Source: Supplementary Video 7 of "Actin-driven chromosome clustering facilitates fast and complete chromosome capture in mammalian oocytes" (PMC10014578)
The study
The authors film and fix human and porcine oocytes around nuclear envelope breakdown (NEBD), and perturb the cytoskeleton, to learn how chromosomes move before the meiotic spindle assembles and why.

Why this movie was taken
According to its caption, it follows one live porcine oocyte expressing mClover3-hCenpC (cyan, kinetochores) and H2B-mCherry (magenta, chromosomes). No drug treatment is stated. Clock in minutes:seconds; the related figure counts time from NEBD. Scale bar 10 µm. Frame interval not stated. The file opens with a title card. Caution: the other frame supplied is a single greyscale panel (clock 00:00, bar 10 µm) that does not match these colours. It resembles the paper's greyscale F-actin recordings (UtrCH probe, for example mScarlet-UtrCH in Supplementary Video 5, part II), so part or all of the file may show F-actin instead. Check the colours before naming any structure.

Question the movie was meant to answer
How do kinetochores and chromosomes, or the labelled structures if the content is F-actin, behave in the nuclear region over time?

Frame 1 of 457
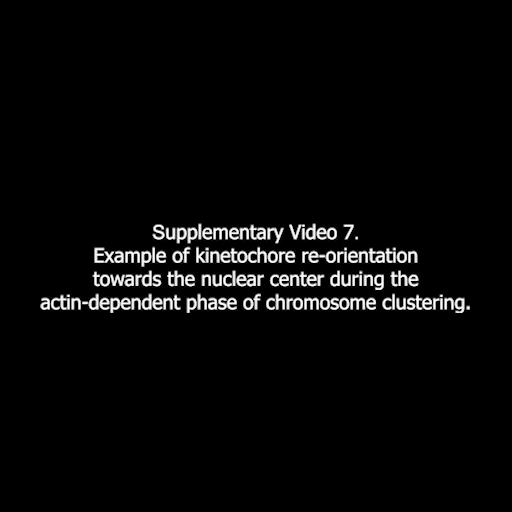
A mammalian oocyte waits in prophase I with its paired homologous chromosomes, the bivalents, spread through a large nucleus. When CDK1 activity rises, the nuclear envelope breaks down and cytoplasm mixes with the nuclear contents. Because these oocytes lack canonical centrosomes, spindle microtubules build up slowly, so bivalents scattered over such a wide volume could be missed or captured late. In starfish oocytes, a contracting F-actin network collects the chromosomes before microtubules capture them (PMC6080919). The card's wording, "actin-dependent phase of chromosome clustering", says the authors assign a role to actin here as well, presumably followed by a phase that depends on microtubules.

This movie is meant to probe orientation. CENP-C marks the inner kinetochore and H2B marks the chromatin, so together they can show which part of each bivalent leads as it moves inward. Kinetochores turning toward the nuclear centre would suit a pull on them, but such a pull need not come from microtubules: in other porcine oocytes of this study, actin cables touch kinetochores and move with them, and the contact is still seen under nocodazole. Actin pushing on chromosome arms from behind might also swing them round.

Only the title card is shown, so the oocyte's state, including whether its envelope is intact, is still unknown. The re-orientation is the authors' claim, not yet something seen, and the coming frames must first show whether the signal is kinetochores and chromatin or F-actin.

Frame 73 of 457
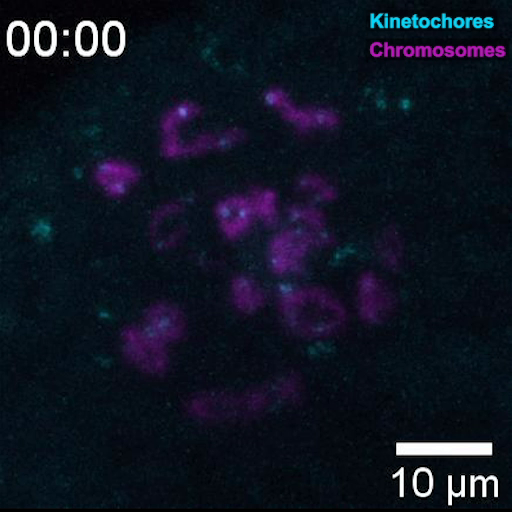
The oocyte's bivalents are condensed and mostly separate, but still scattered across a region roughly 30–35 µm wide, the starting state that clustering must gather up. The two labels settle the earlier doubt: this is CENP-C and H2B, so any actin involvement must be inferred here.

Open rings and a bent, V-shaped bivalent suggest homologues held together by chiasmata, with CENP-C at separated sites, near both ends of the V and on opposite sides of a faint ring. Kinetochores show no shared inward bias yet: the elongated bivalent at the upper edge carries its brightest CENP-C focus at its outer tip, and the V has one focus facing outward and one further in. That suits chromosomes not yet under a common directed force.

CENP-C-channel spots lacking H2B outside the chromosome group are probably aggregates or autofluorescent granules. Time zero probably marks NEBD, but no envelope marker confirms it, and this single time point cannot show movement.

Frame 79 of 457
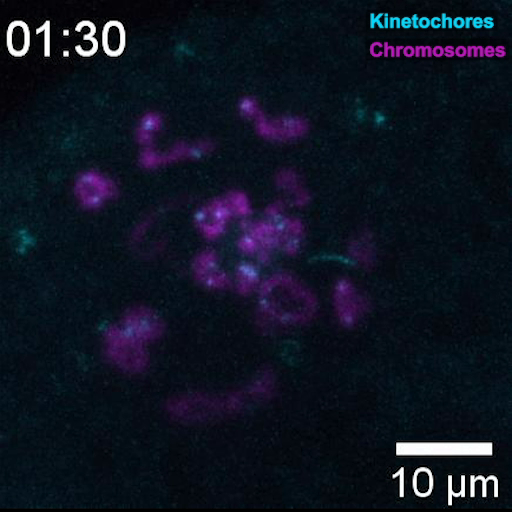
Clustering has probably begun, but only weakly and mainly in the middle of the group. Over 90 s, outer bivalents and the chromatin-free CENP-C-channel spots shift together by about 2–3 µm, so most of this displacement is drift of the oocyte or stage. Against that drift, the large ring and a small bivalent beside it move roughly 2–3 µm closer to the central chromosomes, while the outer ring of bivalents converges by about 1 µm at most. Slow contraction of a surrounding network could give that small inward shift, but changes in focal plane also contribute, since some bivalents sharpen while the faint ring fades.

Kinetochores still do not lead: the V-shaped bivalent keeps its shape apart from one arm straightening, and its CENP-C focus there stays at the outer tip. Central CENP-C foci are clearer, which may reflect rotation or focus. The curved CENP-C-channel strand lacks H2B, so it is probably not a kinetochore; its identity is unknown.

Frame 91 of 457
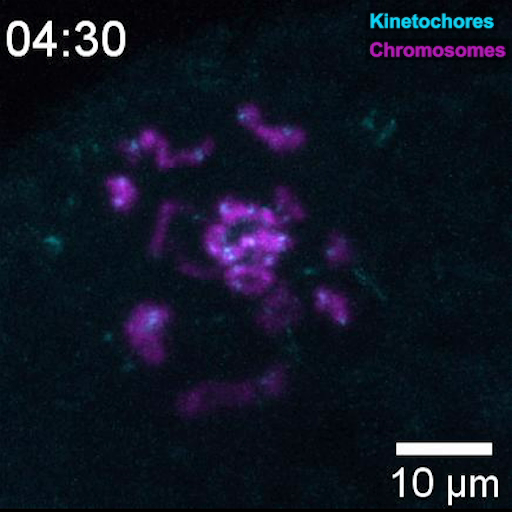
Clustering is now clear: peripheral bivalents move inward while the central ones pack into a tight, ring-like group. The left-hand small ring and the bivalent opposite it come about 5 µm closer over 3 min, mostly in the second half, and their opposite directions rule out drift alone. Convergence is uneven, since the upper and lower bivalents approach by only about 1.5 µm. The central group narrows from roughly 11 to 9 µm, though brighter H2B there may partly reflect focus.

About 0.8 µm/min per bivalent would suit contraction of an actin network, but early microtubules remain possible. The left chromatin-free spot moves in alongside its neighbouring bivalent, while the unidentified strand moves outward past another, so surrounding material is not being swept in uniformly.

Kinetochores still do not consistently lead. The V-shaped bivalent's outer arm folds, swinging its CENP-C focus about 3 µm, yet that focus stays on the outer side. This looks like reshaping under uneven force rather than a sustained poleward-type pull.

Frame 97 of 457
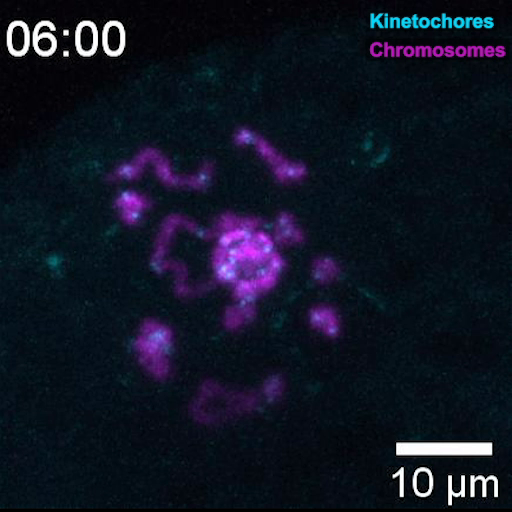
Clustering continues and becomes more even around the group: the upper and lower bivalents come about 1.5–2 µm closer in 90 s, faster than before, and the left and right ones approach by about as much. Everything also shifts about 2 µm together, chromatin-free spots included, so only this relative approach counts as clustering. The central bivalents tighten into a compact rosette about 7 µm wide, although refocusing may contribute, as the clearer bent chromatin to its left suggests.

The upper bivalent gives the first hint that a kinetochore can lead. Its inner CENP-C end advances nearly 2 µm against the drift while its outer end barely moves, so the chromosome straightens and its foci separate from about 5 to 6 µm. A pull on that kinetochore is plausible, and an actin cable could supply it as well as a microtubule, since cables touch kinetochores in other oocytes of this study; rotation into the focal plane or uneven drag could look similar. The small bivalent below the rosette has CENP-C at its inner end, yet other bivalents still carry outward foci, so reorientation is at most partial.

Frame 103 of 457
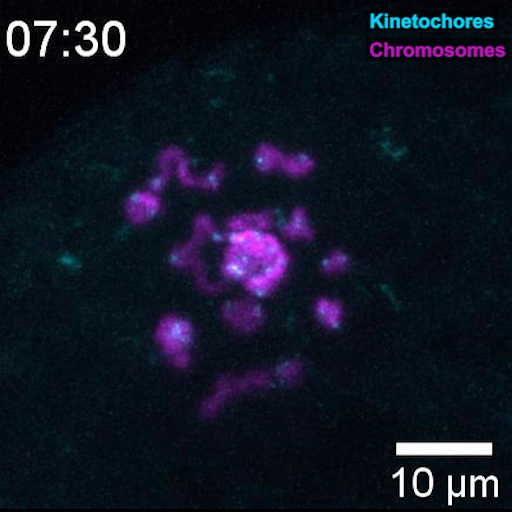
Chromosome clustering continues, but bivalents now fold and shorten as much as they travel. Upper and lower bivalents come about 2 µm closer over 90 s, left and lower-right ones about 1 µm, and the small right-hand bivalent gains no ground on the rosette, which tightens slightly.

The kinetochore lead I suggested for the upper bivalent did not last: its inner CENP-C end backs out while its outer end swings inward, leaving it roughly tangential, with its foci about 4.6 µm apart instead of 6. The V-shaped bivalent folds too, its foci closing from about 8 to 6 µm. Tilting in depth may contribute, but both fit compression from outside, probably by actin, better than a steady pull on one kinetochore.

Orientation remains mixed. Left of the rosette, one CENP-C focus now projects outward as the chromatin beside it draws in, whereas the small right-hand bivalent shows CENP-C on its inner side. CENP-C below the rosette no longer clearly marks that bivalent's inner end.

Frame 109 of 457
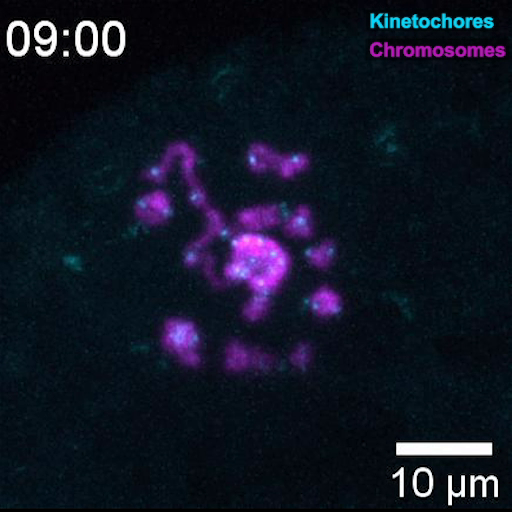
Clustering continues, and some kinetochores now face inward. With little shared drift, the left and right bivalents close by about 2.4 µm in 90 s. The lower elongated bivalent travels most, about 3 µm, swinging its outer arm inward and shortening in projection, partly perhaps by tilting. The upper one hardly approaches, so the force is still uneven. The rosette stays about 6.5 µm wide, so the gathering is now peripheral.

The small right-hand bivalent advances with one CENP-C focus projecting from its inner edge, and its lower neighbour now shows an inner focus where an outer one had dominated. Below the rosette, chromatin trails from CENP-C touching the rosette, although that focus may belong to another bivalent. A pull on kinetochores could begin turning these chromosomes; actin cables, which touch kinetochores in other oocytes of this study even under nocodazole, are as good a candidate as early microtubules, and drag on the arms remains possible.

The V-shaped bivalent's inner arm swings toward the chromatin beside the rosette and seems to meet it, perhaps only by overlap in depth; its other focus stays outward. Reorientation is therefore still local.

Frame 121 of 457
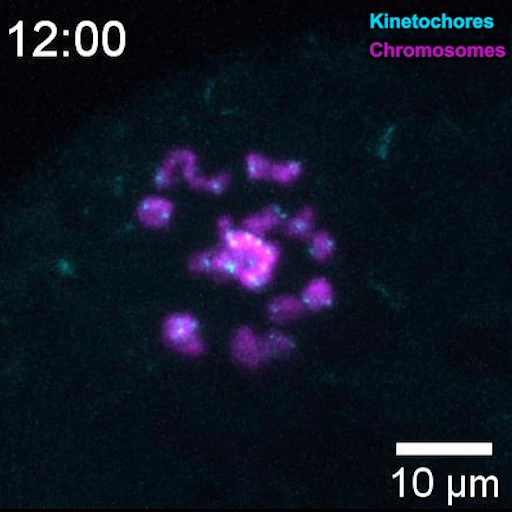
Clustering continues, but more slowly and by local compaction. Over 3 min the upper and lower bivalents close by about 2 µm and the left and lower-right ones by about 1 µm, while the small right-hand bivalent gains almost nothing on the left. Near the centre, the looped chromatin left of the rosette collapses onto it early on, drawing its CENP-C focus about 2.5 µm inward, and the rosette itself narrows to about 5.5 µm. The elongated lowest bivalent folds up: its two lobes close from 6 to 4.6 µm by 10:30 and are joined by 12:00, unless they are two neighbours meeting.

The V-shaped bivalent now stands clear of the chromatin beside the rosette, so their apparent meeting was overlap or brief contact. It forms an arch with both CENP-C ends on the inner side and its bend outermost, as expected if kinetochores were pulled inward or the arms pushed from behind.

Other kinetochores lose that bias: the lower-right bivalent's foci now lie along its lower, mostly outer edge. The chromatin trailing below the rosette has vanished, and a bivalent appears nearby, either swung round or newly in focus, weakening my suggestion of kinetochore-led movement there. Actin-driven crowding still seems likelier than stable microtubule attachment.

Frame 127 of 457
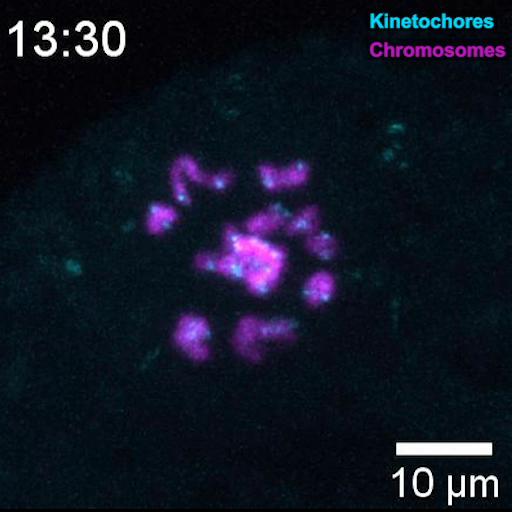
Clustering continues slowly, and two upper bivalents now turn individual kinetochores inward. With shared drift discounted, the left and lower-right bivalents close by about 1 µm over 90 s, and the upper and lower ones by slightly more. The V-shaped bivalent's outer arm swings in: its CENP-C focus comes more than 2 µm closer to the rosette, from about 12 to 9.5 µm, while its chromatin as a whole stays about 10 µm away and the other focus stays nearly put, so the foci close from about 6 to 4.2 µm. This extends the inward bias seen earlier. The upper bivalent also tilts, one CENP-C focus moving to its inner edge while the other stays outside.

A pull on single kinetochores fits these one-ended swings. Actin cables are a good candidate, since in other porcine oocytes of this study they touch single kinetochores and move with them; early microtubules, or actin pushing an arm, could cause the same hinge motion. Orientation is not general: the small right-hand bivalent's foci now lie roughly tangentially. The rosette keeps its size as its central gap fills. The faint bivalent below it disappears, probably leaving the imaged depth or overlapping a lower neighbour, so its orientation cannot be followed.

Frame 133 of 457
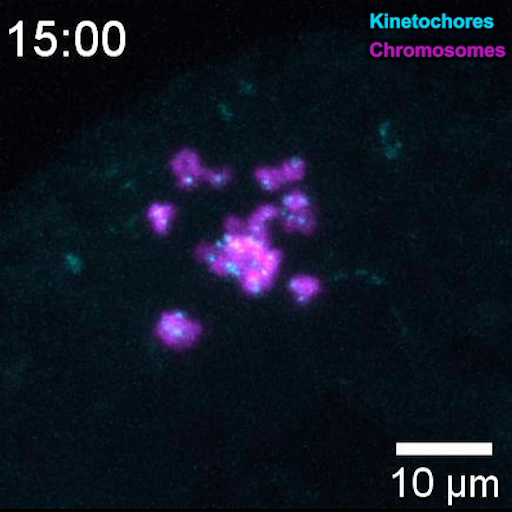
Clustering continues unevenly. The left and lower-right bivalents close by about 1.5 µm over 90 s. The two bivalents right of the rosette come together, which needs up to 3–4 µm of travel by one of them if I have paired them correctly. The chromatin above the rosette now appears joined to it. The lower-left bivalent gains no ground on the rosette, and its lower neighbour disappears, probably leaving the imaged depth.

The V-shaped bivalent folds or tilts further, its foci closing from about 4.3 to 3.1 µm. Both kinetochores remain on its inner side, but the swinging one draws back toward the bend without nearing the rosette. That weakens my suggestion of a kinetochore pull and better suits compaction or rotation under external, perhaps actin-based, force.

Orientation stays mixed: the newly paired bivalents show CENP-C facing the rosette, whereas several foci sit along the rosette's left margin and one projects from the lower edge of the small right-hand bivalent. Kinetochores are therefore still not uniformly directed inward.

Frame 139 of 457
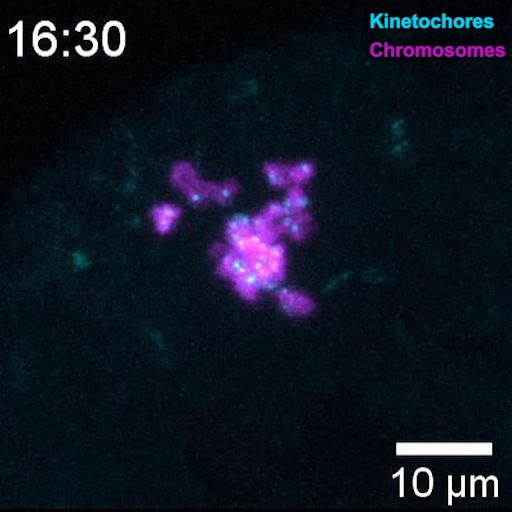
Bivalents are now joining the central mass, and inward-facing kinetochores become easier to find. With about 0.7 µm of shared drift discounted, the V-shaped bivalent closes on the rosette by just over 1 µm in 90 s. Both CENP-C foci stay about 3.1 µm apart and keep to the inner side, on average about 0.6 µm closer to the group's centre than the chromatin. This inward posture has now lasted through several time points, reviving the kinetochore pull I had played down; actin cables could exert it, though actin pushing from behind would produce the same posture.

The small right-hand bivalent swings round the rosette and lengthens, presenting a CENP-C focus at its inner end where it nearly touches. The pair to the right now adjoins the rosette, and the chromatin on the rosette's left draws in. The left and upper bivalents gain little, and CENP-C clusters on the rosette's outer upper margin, so orientation is still incomplete.

The lower-left bivalent vanishes. Merging would need about 8 µm of travel in 90 s, far faster than its neighbours, so it probably left the imaged depth; yet total H2B hardly falls, because the central mass brightens by nearly as much, so a merger out of the imaged plane cannot be excluded.

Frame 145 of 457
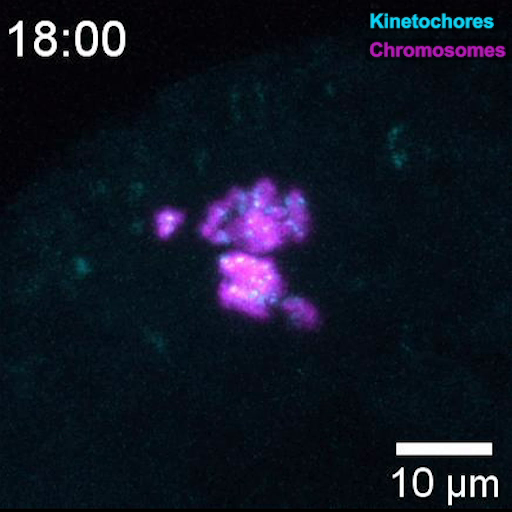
Clustering jumps forward above the rosette, but the chromosomes now form two compact masses rather than one. After about 0.7 µm of shared drift is discounted, the V-shaped bivalent seems to have moved roughly 3 µm in 90 s, if I have matched it correctly. It now joins the upper bivalent and the right-hand pair in an arch around dense chromatin. A narrow chromatin-poor gap separates this mass from the rest of the rosette, about 6.5 µm across, so the rosette I treated as a single gathering centre has probably split or rearranged. Total H2B rises by about a tenth, back to its earlier level, as expected if bivalents that had dropped out of view have come back into depth within the masses. Tilting or a change in imaged depth is therefore a simpler reason for the gap than a force prising the chromosomes apart.

Within the arch, several CENP-C foci line the inner side, with chromatin lobes outside them, the clearest shared orientation so far. Pulling on kinetochores, by actin cables or microtubules, would suit this, as would compaction that pushes the arms. The right-hand member keeps an outer focus, and the isolated left and lower-right bivalents come no closer together, so reorientation and clustering remain incomplete.

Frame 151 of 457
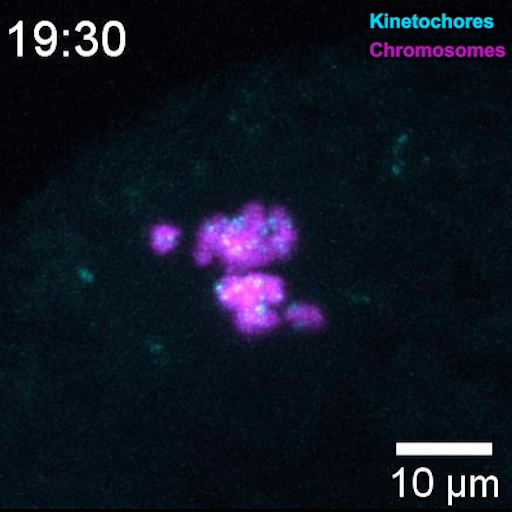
The chromosomes now compact within each mass rather than bringing the masses' outlying bivalents in. The arch of the upper mass folds onto the dense chromatin it enclosed: the chromatin-poor space inside its left limb fills, and the mass narrows from about 11.5 to 10.8 µm. Both masses shift 1–2 µm the same way beyond the roughly 0.8 µm shared drift. The gap between them does not widen and fainter chromatin partly bridges it, so there is no sign of a force driving the masses apart. The lower mass becomes waisted, so its bivalents are still rearranging or tilting.

The isolated left and lower-right bivalents still come no closer together. The lower-right one turns more level beside the lower mass, with CENP-C mainly at its inner end, as a kinetochore pull or arm pushing could produce. The inner lining of the arch is less clear: CENP-C foci now sit in its upper outer notch, and one projects outward from the lower mass. Crowding limits matching individual foci, but the shared orientation I described was local or short-lived.

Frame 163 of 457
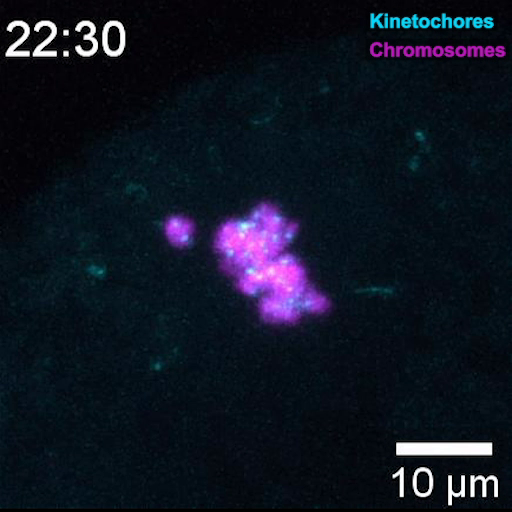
The two chromatin masses reunite: the gap closes to a seam by 21:00, and by 22:30 H2B is continuous across it. The split I described was therefore temporary or a projection effect. The upper mass also narrows by about 2 µm, mostly early as its left flank draws in, while the whole column tilts through rearrangement or rotation.

The lower-right bivalent joins the lower mass within the first 90 s. CENP-C lies at the junction throughout, with chromatin lobes outside it at the end, the most sustained inward-facing arrangement of this bivalent. A pull on kinetochores, by actin cables or by early microtubules, or actin pushing the arms could hold it.

The left bivalent moves only with the roughly 1.5 µm shared drift, and its gap to the mass widens slightly as that flank retracts. One CENP-C focus now faces the mass and another lies on the far side, so turning alone has not brought it in. CENP-C also persists in the outer notch of the upper mass, so reorientation remains incomplete.

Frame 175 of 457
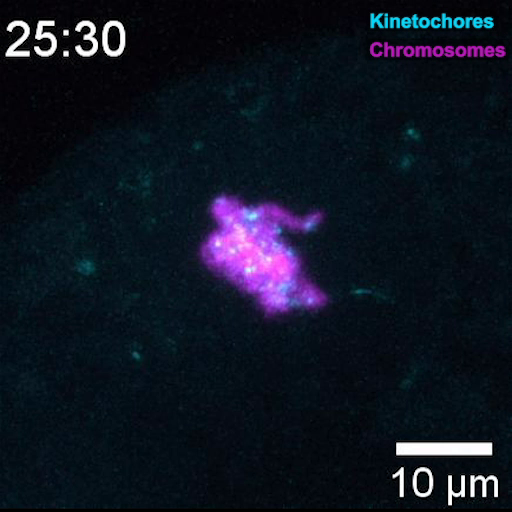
The last isolated bivalent now seems to join the main mass, so nearly all visible chromosomes form one group. The left bivalent travels about 5 µm in 3 min, against slight shared drift. This is roughly twice the earlier clustering speed. At 24:00 its two CENP-C foci lie nearly in line with the mass, one leading and one trailing; by 25:30 the lobe that probably represents it has CENP-C near its outer tip. Its pace, about 2 µm/min, is well below the roughly 9 µm/min of chromosomes captured by microtubules in starfish oocytes (PMC6080919), so speed alone does not argue for capture; actin-driven transport fits as well. Meanwhile, the column's notches fill in as its bivalents pack together.

At the opposite upper flank, a bivalent extends about 6 µm as a thin, bent arm. A CENP-C focus near its free end moves about 2.5 µm outward over the interval. A kinetochore leading away from the mass is not simple compaction; a microtubule or an actin cable holding that kinetochore could stretch the chromosome, though unfolding or tilting into view could contribute. Kinetochores therefore still do not all face inward.

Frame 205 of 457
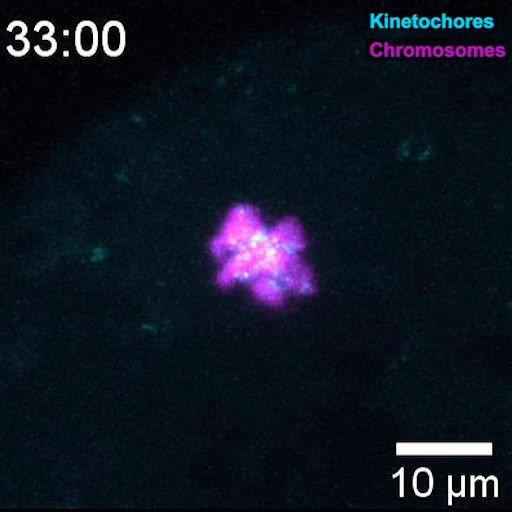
The oocyte's chromosomes compact from a column into a lobed rosette, with most visible CENP-C foci now central and chromatin arms radiating outward, the clearest group-wide orientation so far. The mass shortens from about 16–17 to 13 µm, mostly by 30:00, then largely holds its shape while its central foci become denser. CENP-C's mean distance from the centre falls from about 96% to 89% of H2B's, so kinetochores move in more than chromatin does.

The extended arm straightens by 27:00, but by 28:30 curls back with its CENP-C focus on the inner side of the hook, and by 30:00 is a short, broad lobe. Any outward pull on that kinetochore was therefore brief, or the arm was only unfolding. The lower-right bivalent briefly stands apart at 28:30 and then rejoins, so local forces still shift chromosomes.

Kinetochores gathered inside with arms outside could be left by actin pulling on kinetochores and compacting the group, or held by microtubules beginning to engage them; neither filament is labelled. In a fixed porcine oocyte of this study, about 30 min after NEBD, microtubule loops wrap the cluster from outside, so microtubules need not lie only within the group. Foci persist at the tips of the lower-right and upper lobes, so orientation is incomplete, and overlap in projection may exaggerate the central cluster.

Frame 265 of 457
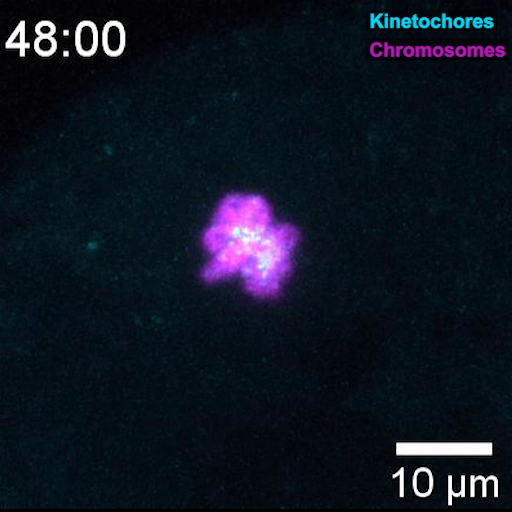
Gathering has ended, and the oocyte's bivalents hold a compact, kinetochore-in, arms-out arrangement while rearranging locally. The mass keeps its projected area, about 97 µm², and a longest dimension near 13 µm over 15 min, so compaction has reached a plateau. One exception resolves: the lower-right lobe, which carried CENP-C at its outer tip, rounds into the mass between 34:30 and 40:30. Another lasts: a CENP-C focus stays near the tip of the upper lobe until at least 46:30, so not every kinetochore has turned in.

CENP-C collects into a short central row by about 36:00, most compact near 40:30, and from about 42:00 a second limb fills in, giving a bent band of foci from the centre into the lower-right lobe by 48:00. Chromatin lobes surround much of this band, and the lower-left arm points outward with no clear focus at its tip. In mouse oocytes, a later prometaphase belt forms as chromosomes move along the surface of a spherical spindle (PMC12457643), but here no spindle is visible and the band could precede it. In another porcine oocyte of this study, microtubule signal builds on and around the cluster over this period, with spindle assembly marked as starting at 50 min, so microtubules probably contribute by now, although a posture left by actin could simply persist. No metaphase plate is evident yet, and projection still hides individual kinetochores.

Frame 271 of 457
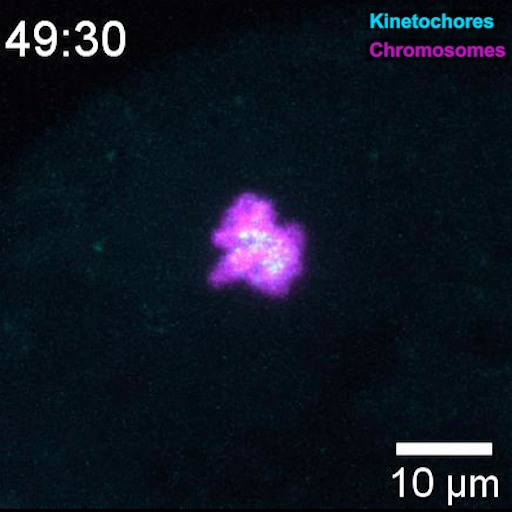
The kinetochore-in, arms-out arrangement holds over these 90 s, while the bivalents adjust locally and the group hardly changes size. Its overall width and length stay near 11 and 12 µm, supporting the plateau in compaction. The bent CENP-C band persists from the centre into the lower-right lobe, with its two densest clusters still about 3.5 µm apart, and most of the group's small displacement is shared with the chromatin-free spots.

The outward chromatin moves more than the CENP-C pattern does: the upper lobe tapers, the cleft above the lower-left arm deepens, and the right and lower lobes fill out into a smoother flank. Arms swinging around relatively steady kinetochores would fit kinetochores held together at the centre, perhaps by microtubules beginning to assemble on and around the cluster, although slight rotation of the whole group could also reshape its outline. Actin crowding alone could preserve the posture too. CENP-C has not resolved into paired rows across a plate, so biorientation is not evident yet.

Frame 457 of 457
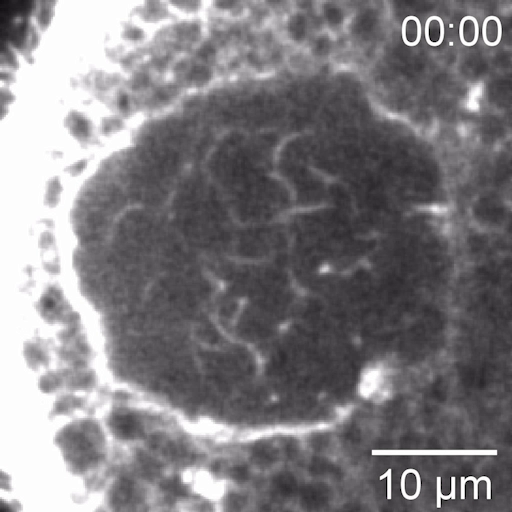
The clock resets to 00:00 and the labels change after a black interval, so this is a separate recording, not a reversal of clustering. It is F-actin, marked by UtrCH, in another porcine oocyte: the same image opens the study's recording of actin cables. The nuclear region is still about 30 µm across and sharply distinct from the brighter, vesicle-rich cytoplasm.

A shell of filaments lines the border between nuclear region and cytoplasm, around a volume similar to that in which the bivalents first lay scattered. The shell is uneven, thick on the side facing the cortex and along an adjoining stretch, faint opposite, and bears a bright patch and an inward spike. Curved actin cables several micrometres long cross the interior. In that full recording the cables rearrange over tens of seconds while the border hardly shrinks in 20 min, and in a further oocyte with labelled chromosomes, interior cables touch chromosomes while the shell stays outside the cluster. Interior cables are therefore better candidates than the shell for moving and turning the bivalents, but chromosomes are unlabelled here and one time point shows no movement, force or chromosome contact.

